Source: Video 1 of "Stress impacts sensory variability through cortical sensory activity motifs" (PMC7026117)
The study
The authors image the dorsal neocortex of mice through a large craniotomy over both hemispheres, using the voltage sensitive dye RH-1692. They compare spontaneous activity with each animal's own responses to sensory stimulation, in control mice and in mouse models of stress.

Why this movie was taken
It illustrates the basic recording. The label reads "Spontaneous VSD ΔF/F0"; colour gives percentage change in dye fluorescence, a report of membrane potential, from dark/blue (low) to red (high). The three small maps at right, labelled Forelimb, Hindlimb and Whisker and tagged with magenta, red and pale cyan dots, appear to be evoked-response templates (scale -0.25 to 0.75%). A second scale (-0.15 to 0.45%) appears to belong to the spontaneous recording, expected in the area that is empty in the first and last frames. White outlines appear to mark the two hemispheres. Acquisition was at 150 Hz, field 8.6 × 8.6 mm; playback speed, the animal's group and whether it was anaesthetised (1% isoflurane) or awake are not stated for this movie.

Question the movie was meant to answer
What does cortical activity look like over space and time without stimulation, and how does it compare with the evoked maps?

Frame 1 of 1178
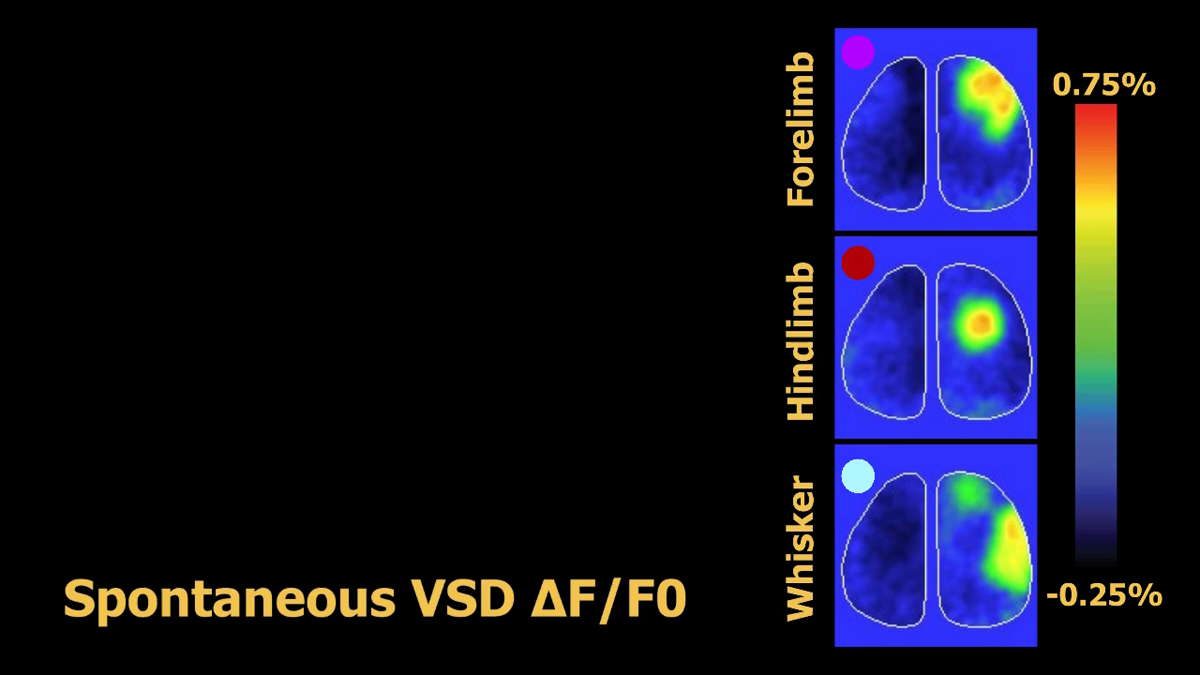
The system is the dorsal neocortex of a mouse, both hemispheres exposed, with its neuronal membranes stained by RH-1692. The dye's fluorescence follows membrane potential summed over many cells; in other work this mostly reflects subthreshold synaptic depolarization in the dendrites of the upper layers. Sensory input reaches cortex through the thalamus, then spreads through horizontal, long-range and callosal axons. These same circuits also depolarize without stimulation, and the experiment asks whether that spontaneous activity takes shapes resembling sensory responses.

No spontaneous activity can be judged yet, because the recording area is still empty; this is not cortical silence. The evoked templates do show how this cortex is organized. Each stimulus depolarizes one hemisphere while the other stays near baseline, as expected if crossed pathways drive the side opposite the stimulus. Forelimb input engages an anterolateral territory, hindlimb input a compact patch nearer the midline, and whisker input a large lateral and more posterior zone, probably barrel cortex. The whisker map also has a weaker, separate frontomedial patch, probably whisker motor cortex recruited through sensory-to-motor projections. Each map is a single snapshot, so it cannot show the order of activation. Whether the mouse is awake or anaesthetised, which would strongly shape spontaneous activity, is not stated.

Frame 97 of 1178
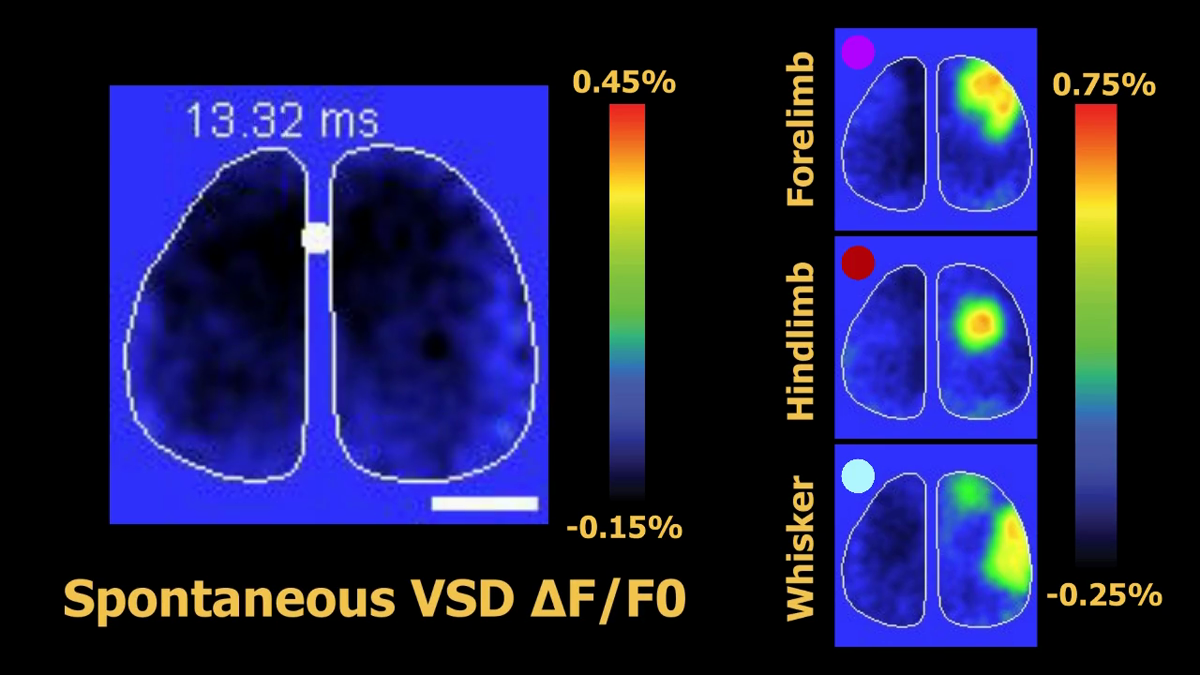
The cortex begins the recording in a quiet, relatively hyperpolarized phase shared by both hemispheres. At 13.32 ms, two samples into the 150 Hz recording, RH-1692 signal is low across nearly all of the exposed cortex, mostly below zero change if the uniform surround marks zero. Since ΔF/F0 is relative, this means less depolarized than the reference, not a known resting voltage.

Low signal on both sides at once suggests that synaptic drive is reduced across the whole network, probably a Down-like state in which recurrent excitation has lapsed and thalamic input is weak. Callosal coupling and shared subcortical input could both keep the hemispheres together. The lateral margins, especially on the side carrying the evoked responses, sit slightly nearer baseline, but one time point cannot separate early depolarization from noise or edge effects.

No forelimb, hindlimb or whisker pattern is present yet. The white square on the midline is probably bregma, a landmark for comparing spontaneous activity with the templates.

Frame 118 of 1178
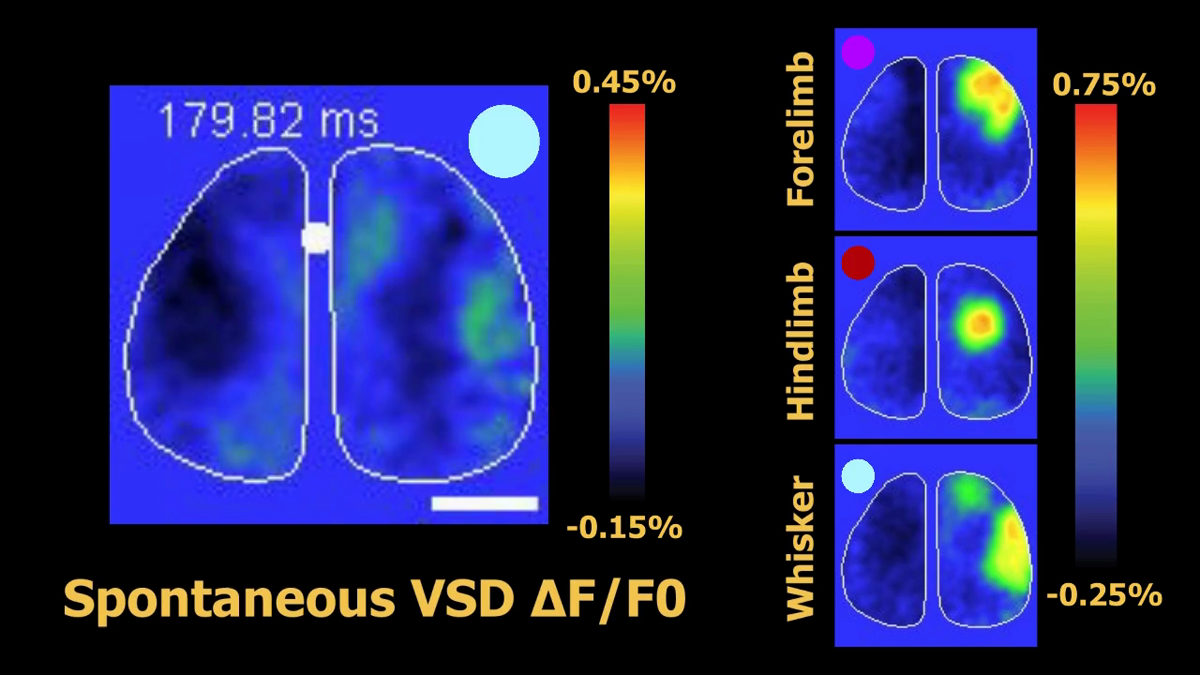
The cortex leaves its quiet phase through separate regional depolarizations, and by 179.82 ms one hemisphere resembles its own whisker response, as the authors' whisker tag indicates. Posterior midline cortex, probably retrosplenial, rises on both sides from about 47 ms and peaks near 133 ms, stronger opposite the template hemisphere; it then weakens as signal shifts posterolaterally there. By 80 ms a separate focus in probable barrel cortex appears and keeps growing, which supports reading the earlier lateral margin signal as a possible early depolarization.

A frontomedial patch joins by 166 ms. Barrel-to-motor projections could recruit it, but a lag of tens of milliseconds is slow compared with evoked whisker responses in other work, and the forward-extending midline activity is an alternative source. The patch also lies more posterior than in the template.

The match is therefore partial and weak, around 0.1–0.2%. Lateral cortex opposite stays low, so the hemispheres do not depolarize as one unit.

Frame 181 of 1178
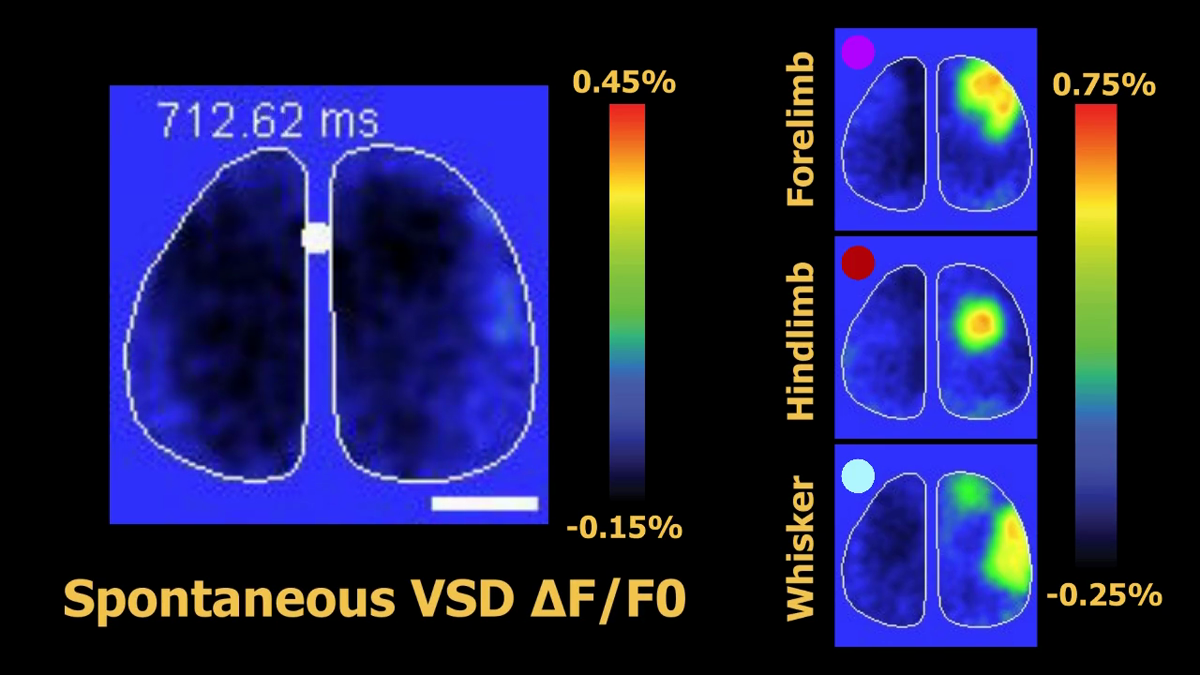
The whisker-like pattern strengthens and merges into a wave engaging both hemispheres, which then collapses into a second quiet phase. The whisker tag stays on until 280 ms, while the barrel and frontomedial patches grow toward roughly 0.2% and join. Frontal cortex opposite rises from about 200 ms, before most lateral cortex there, which fits callosal recruitment of motor cortex, though shared thalamic drive could do the same. Central somatosensory cortex on both sides fills late, by about 333 ms, and then holds the maximum. Recurrent excitation probably sustains this Up-like state for roughly 300 ms.

By 366 ms the lateral whisker territory that led on the template side has dropped below baseline while its neighbours stay high, and by 446 ms it has partly recovered. Local inhibition or adaptation may explain this, but the loss follows the craniotomy edge, so movement there is an equally serious alternative.

Shutdown begins medially. From 533 ms an anterolateral remnant earns the forelimb tag, but signal also persists posterolaterally and weakly in the other hemisphere, so this sensory-like shape arises during decay and is only a partial match. By 633 ms both hemispheres are low, and deeper still at 713 ms, probably as synaptic drive lapses and adaptation outlasts it.

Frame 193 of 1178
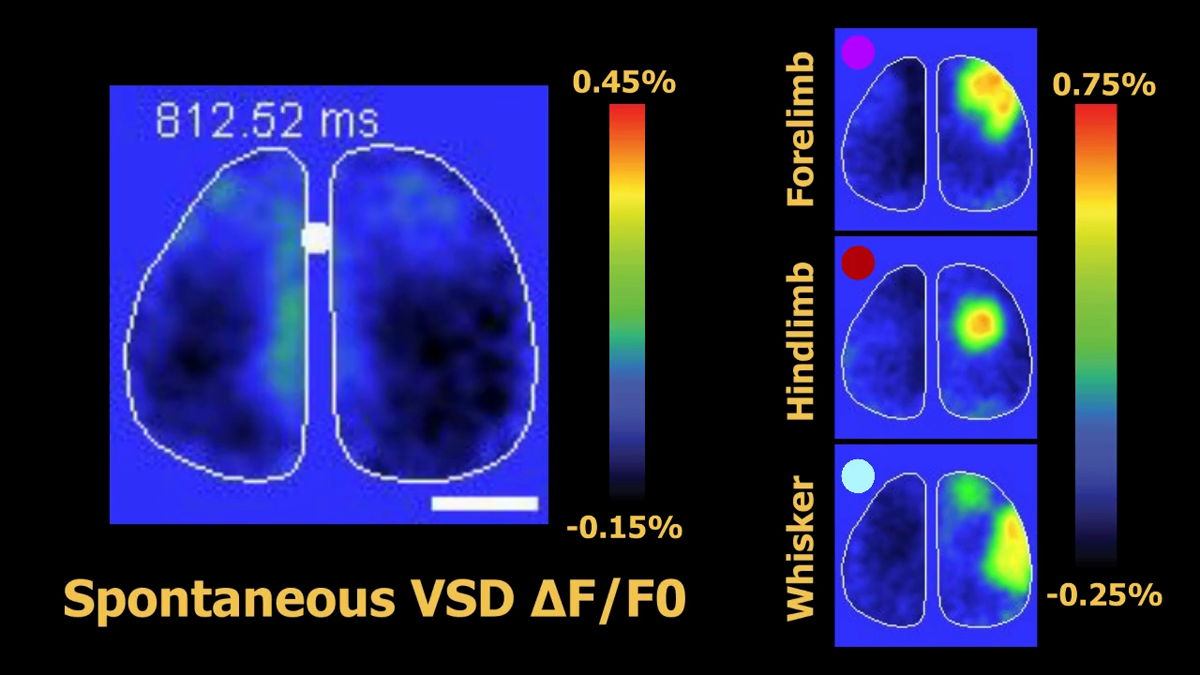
The cortex leaves its second quiet phase through a midline and frontal network, while sensory cortex stays quiet. Both hemispheres remain low until about 746 ms. From 766 ms, a strip of probable retrosplenial cortex begins to rise opposite the template hemisphere, alongside a faint anterolateral rise on the template side. By 812 ms the strip reaches roughly 0.1%, extends forward toward cingulate and secondary motor cortex, and has a weaker partner across the midline. Frontal cortex is also rising on both sides.

These regions are strongly interconnected in other work, and callosal or shared thalamic input could align them; the nearly simultaneous rises do not reveal a single source. The stronger midline side is the same as in the first onset, suggesting a recurring route.

Lateral and posterior cortex stays below baseline, especially in the template hemisphere, so no template is matched. The lateral margin signal there fades instead of growing, which weakens my earlier reading of such signal as early depolarization.

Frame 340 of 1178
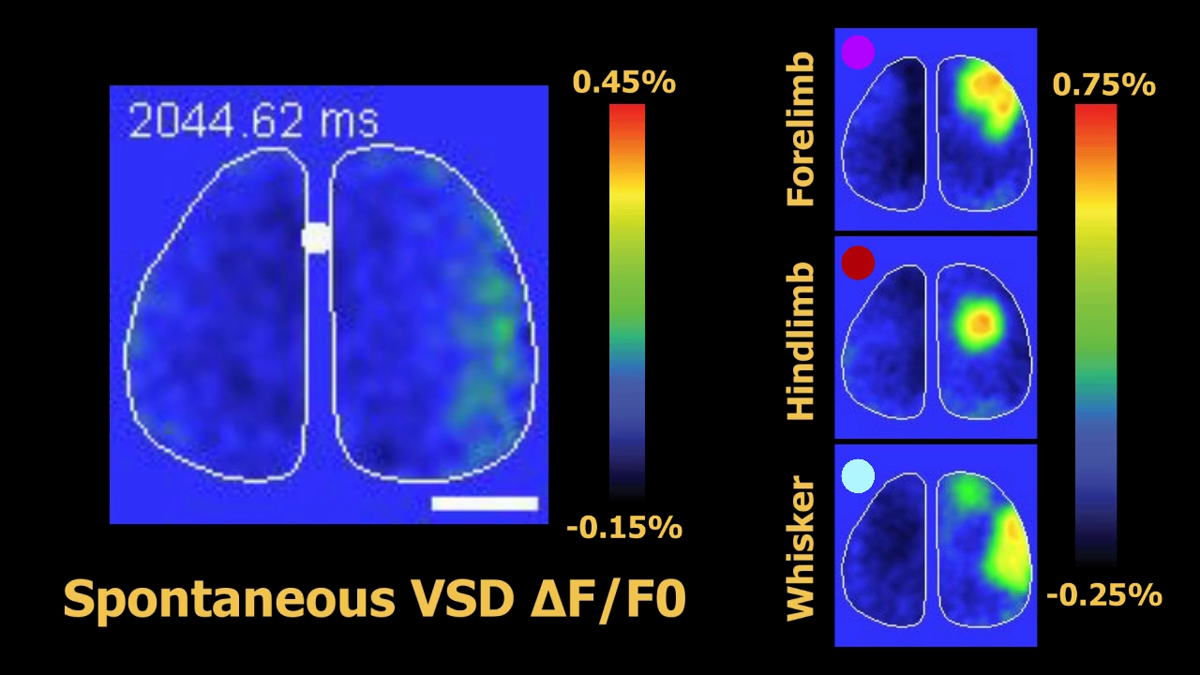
The midline and frontal onset becomes a near-global wave, which retreats into a forelimb-like pattern before a long quiet phase. From 832 ms the midline strips spread laterally, and by 932–966 ms the maximum, about 0.3%, sits in central somatosensory cortex on both sides. Recurrent excitation, with callosal and shared thalamic drive, probably recruits this rested cortex.

Medial cortex falls back first. From 1066 to 1186 ms an anterolateral focus of about 0.2% stands out on the template side and earns the forelimb tag; it matches the evoked territory well, but it has a weaker partner opposite and faint posterior company. Since the anterolateral signal grows while the rest declines, local or thalamic drive there is more likely than a passive remnant. By 1212 ms only weak posterior patches, probably visual cortex, and a faint anterolateral trace remain.

At 1299 ms lateral cortex is deeply low, off the scale on the template side and milder opposite, while medial cortex stays near baseline. The template side's margin was also low near 390 and 800 ms; it rises at 1631 ms, falls near 1795 ms and rises again at 2044 ms. This cycle of roughly half a second, without a frontomedial partner, suggests breathing-linked movement or blood-volume change more than barrel cortex activity.

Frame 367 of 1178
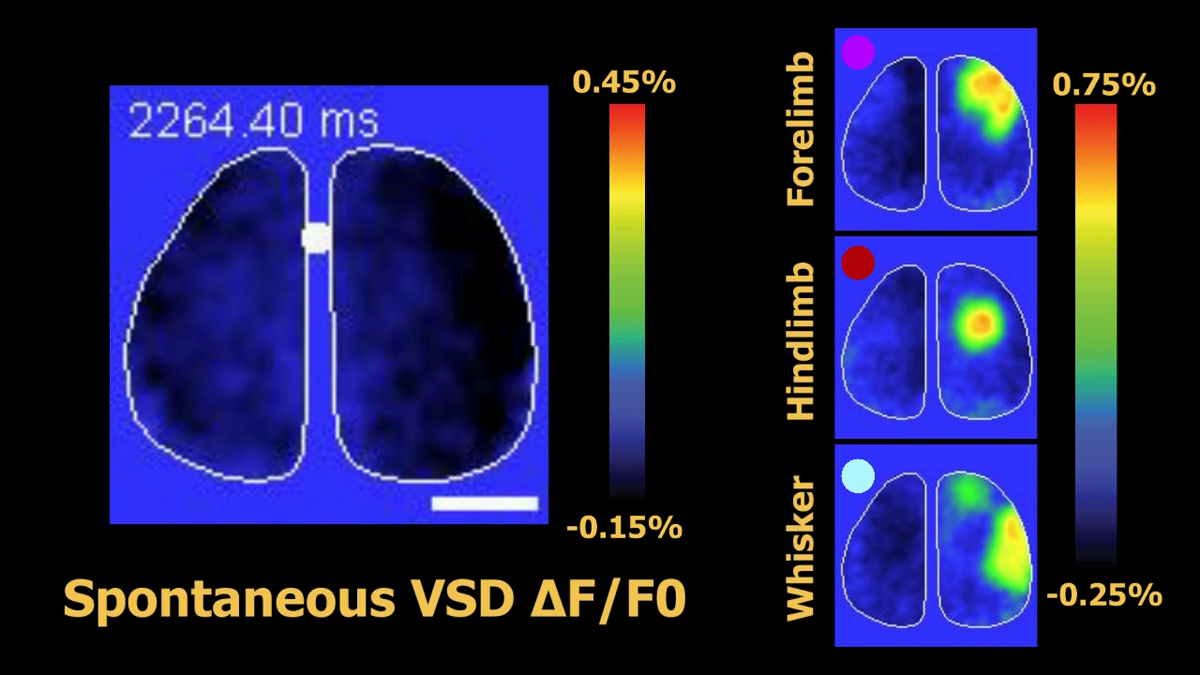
The cortex shows no new wave; instead the template side's lateral margin swings from high to very low, and both hemispheres dip with it. The lateral signal persists from 2044 ms through about 2145 ms, thins by 2178 ms and never recruits a frontomedial partner or spreads inward, so it is not a convincing whisker event. By 2264 ms the template hemisphere's lateral cortex is near or beyond the bottom of the scale, with a smaller anterolateral low opposite.

The timing points away from neurons as the main cause. The same margin was low near 390, 800, 1300 and 1795 ms, so this fall arrives on a cycle of about half a second, and it is steepest laterally while midline cortex changes little. A rate of about 2 per second lies within the breathing range of anaesthetised mice (PMC10911610), so breathing-linked movement or blood-volume change is the best guess, although respiration was not recorded here. A modest loss of synaptic drive may add to it, since central cortex is also somewhat lower than at 2044 ms.

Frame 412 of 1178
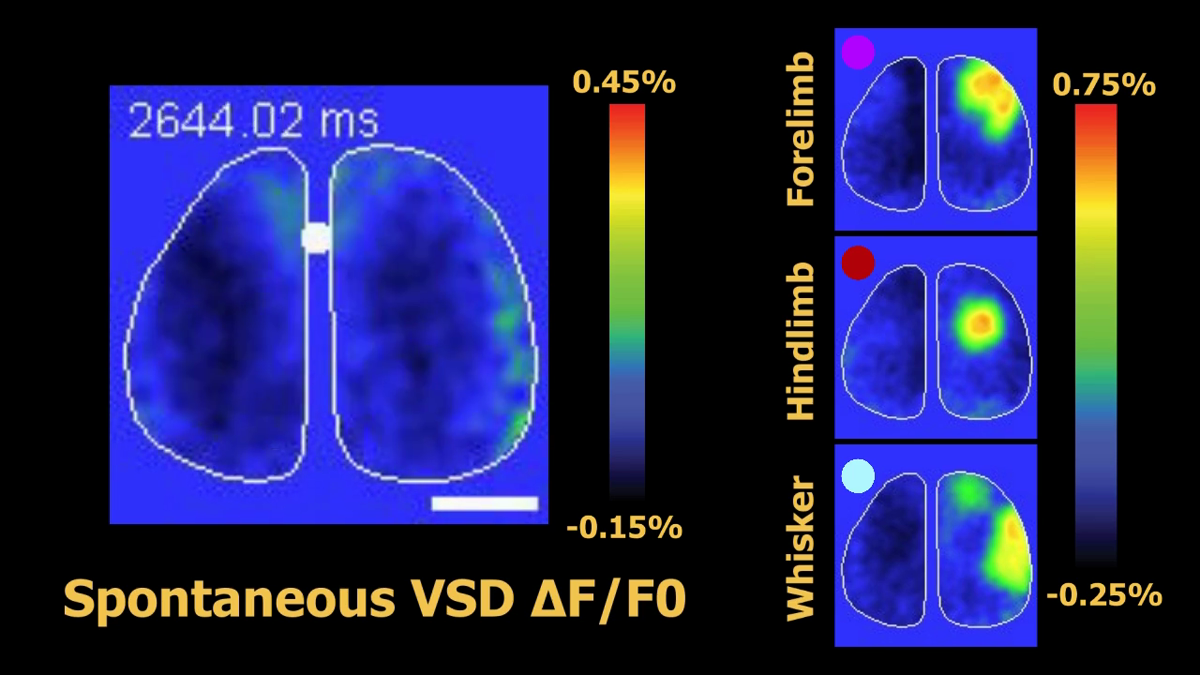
The cortex stays in its quiet phase for about 300 ms more, then begins to leave it through frontal midline cortex on both sides. The low point moves during that time. The template hemisphere's lateral cortex recovers by 2378 ms, while medial cortex deepens, especially opposite the templates by 2577 ms. The lateral recovery is the expected upswing of the half-second margin rhythm, but the medial deepening does not follow that rhythm, so synaptic drive probably remains weak there.

By 2644 ms, roughly 0.1% depolarization flanks the midline at and ahead of probable bregma, likely in anterior cingulate and secondary motor cortex. Its two-sided appearance within 67 ms suggests callosal coupling or shared thalamic drive. This again recruits the midline-frontal network, but now without a clear retrosplenial lead, so the recurring route is only partly supported.

The template hemisphere's lateral strip grows from 2511 ms and coincides with frontal activity, but the bilateral midline pattern and still-low central cortex differ from the whisker template. Its rise again falls about midway between two expected lows, so the margin rhythm explains it without barrel cortex activity.

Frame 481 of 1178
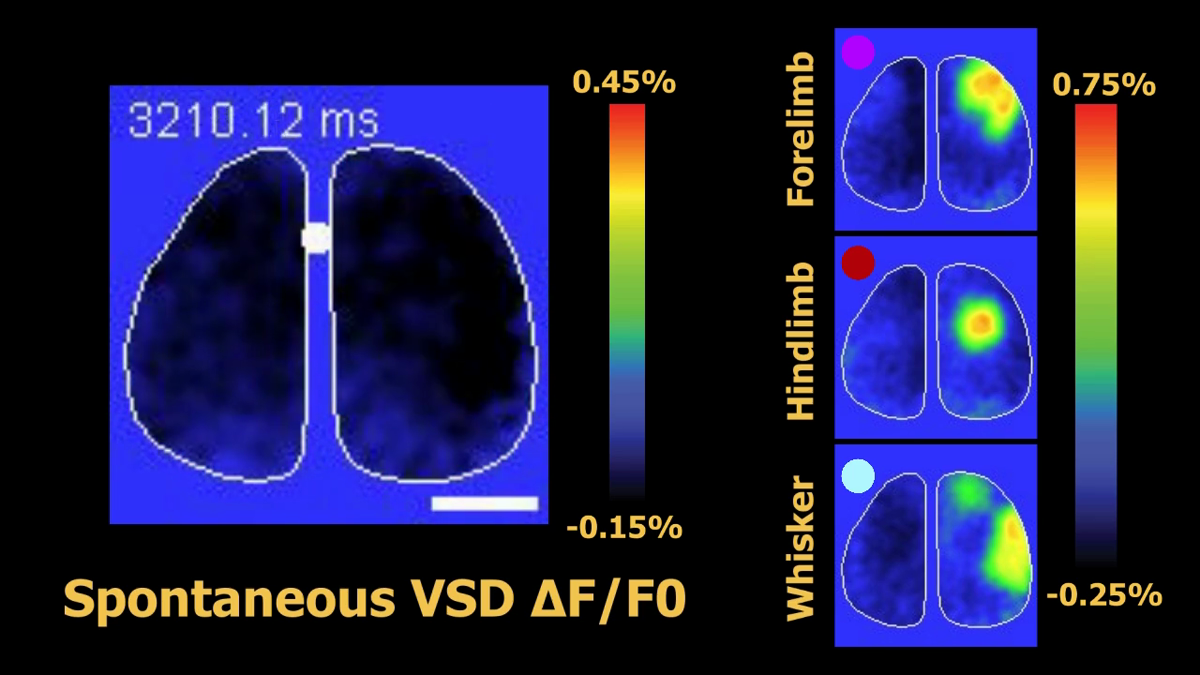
The midline-frontal onset becomes the strongest shared depolarization so far, and somatosensory cortex joins late. By 2731 ms, within 87 ms, activity spans both hemispheres and is highest along the midline, but mirror-image gaps remain in central-lateral cortex. The gap opposite the templates is near the peak by 2831 ms; the template side's gap fills too, and a focus a little above 0.3% stands out there near 2897 ms. Recurrent excitation and callosal or thalamic drive probably recruit these areas, perhaps more strongly because they had rested.

The hindlimb tag covers this late sensory phase, from 2831 to about 2990 ms, though the focus sits slightly behind the template patch and rides on a global wave, unlike the confined evoked response. It blends into the wave by 3010 ms.

Shutdown again begins medially, by 3064–3110 ms, and by 3210 ms both hemispheres reach a deep trough. Adaptation after intense activity fits the medial fall. The template side's lateral lows near 2797 ms and again at 3210 ms keep the half-second rhythm, so movement or blood-volume change probably deepens the trough there and may cut the lateral edge off the wave.

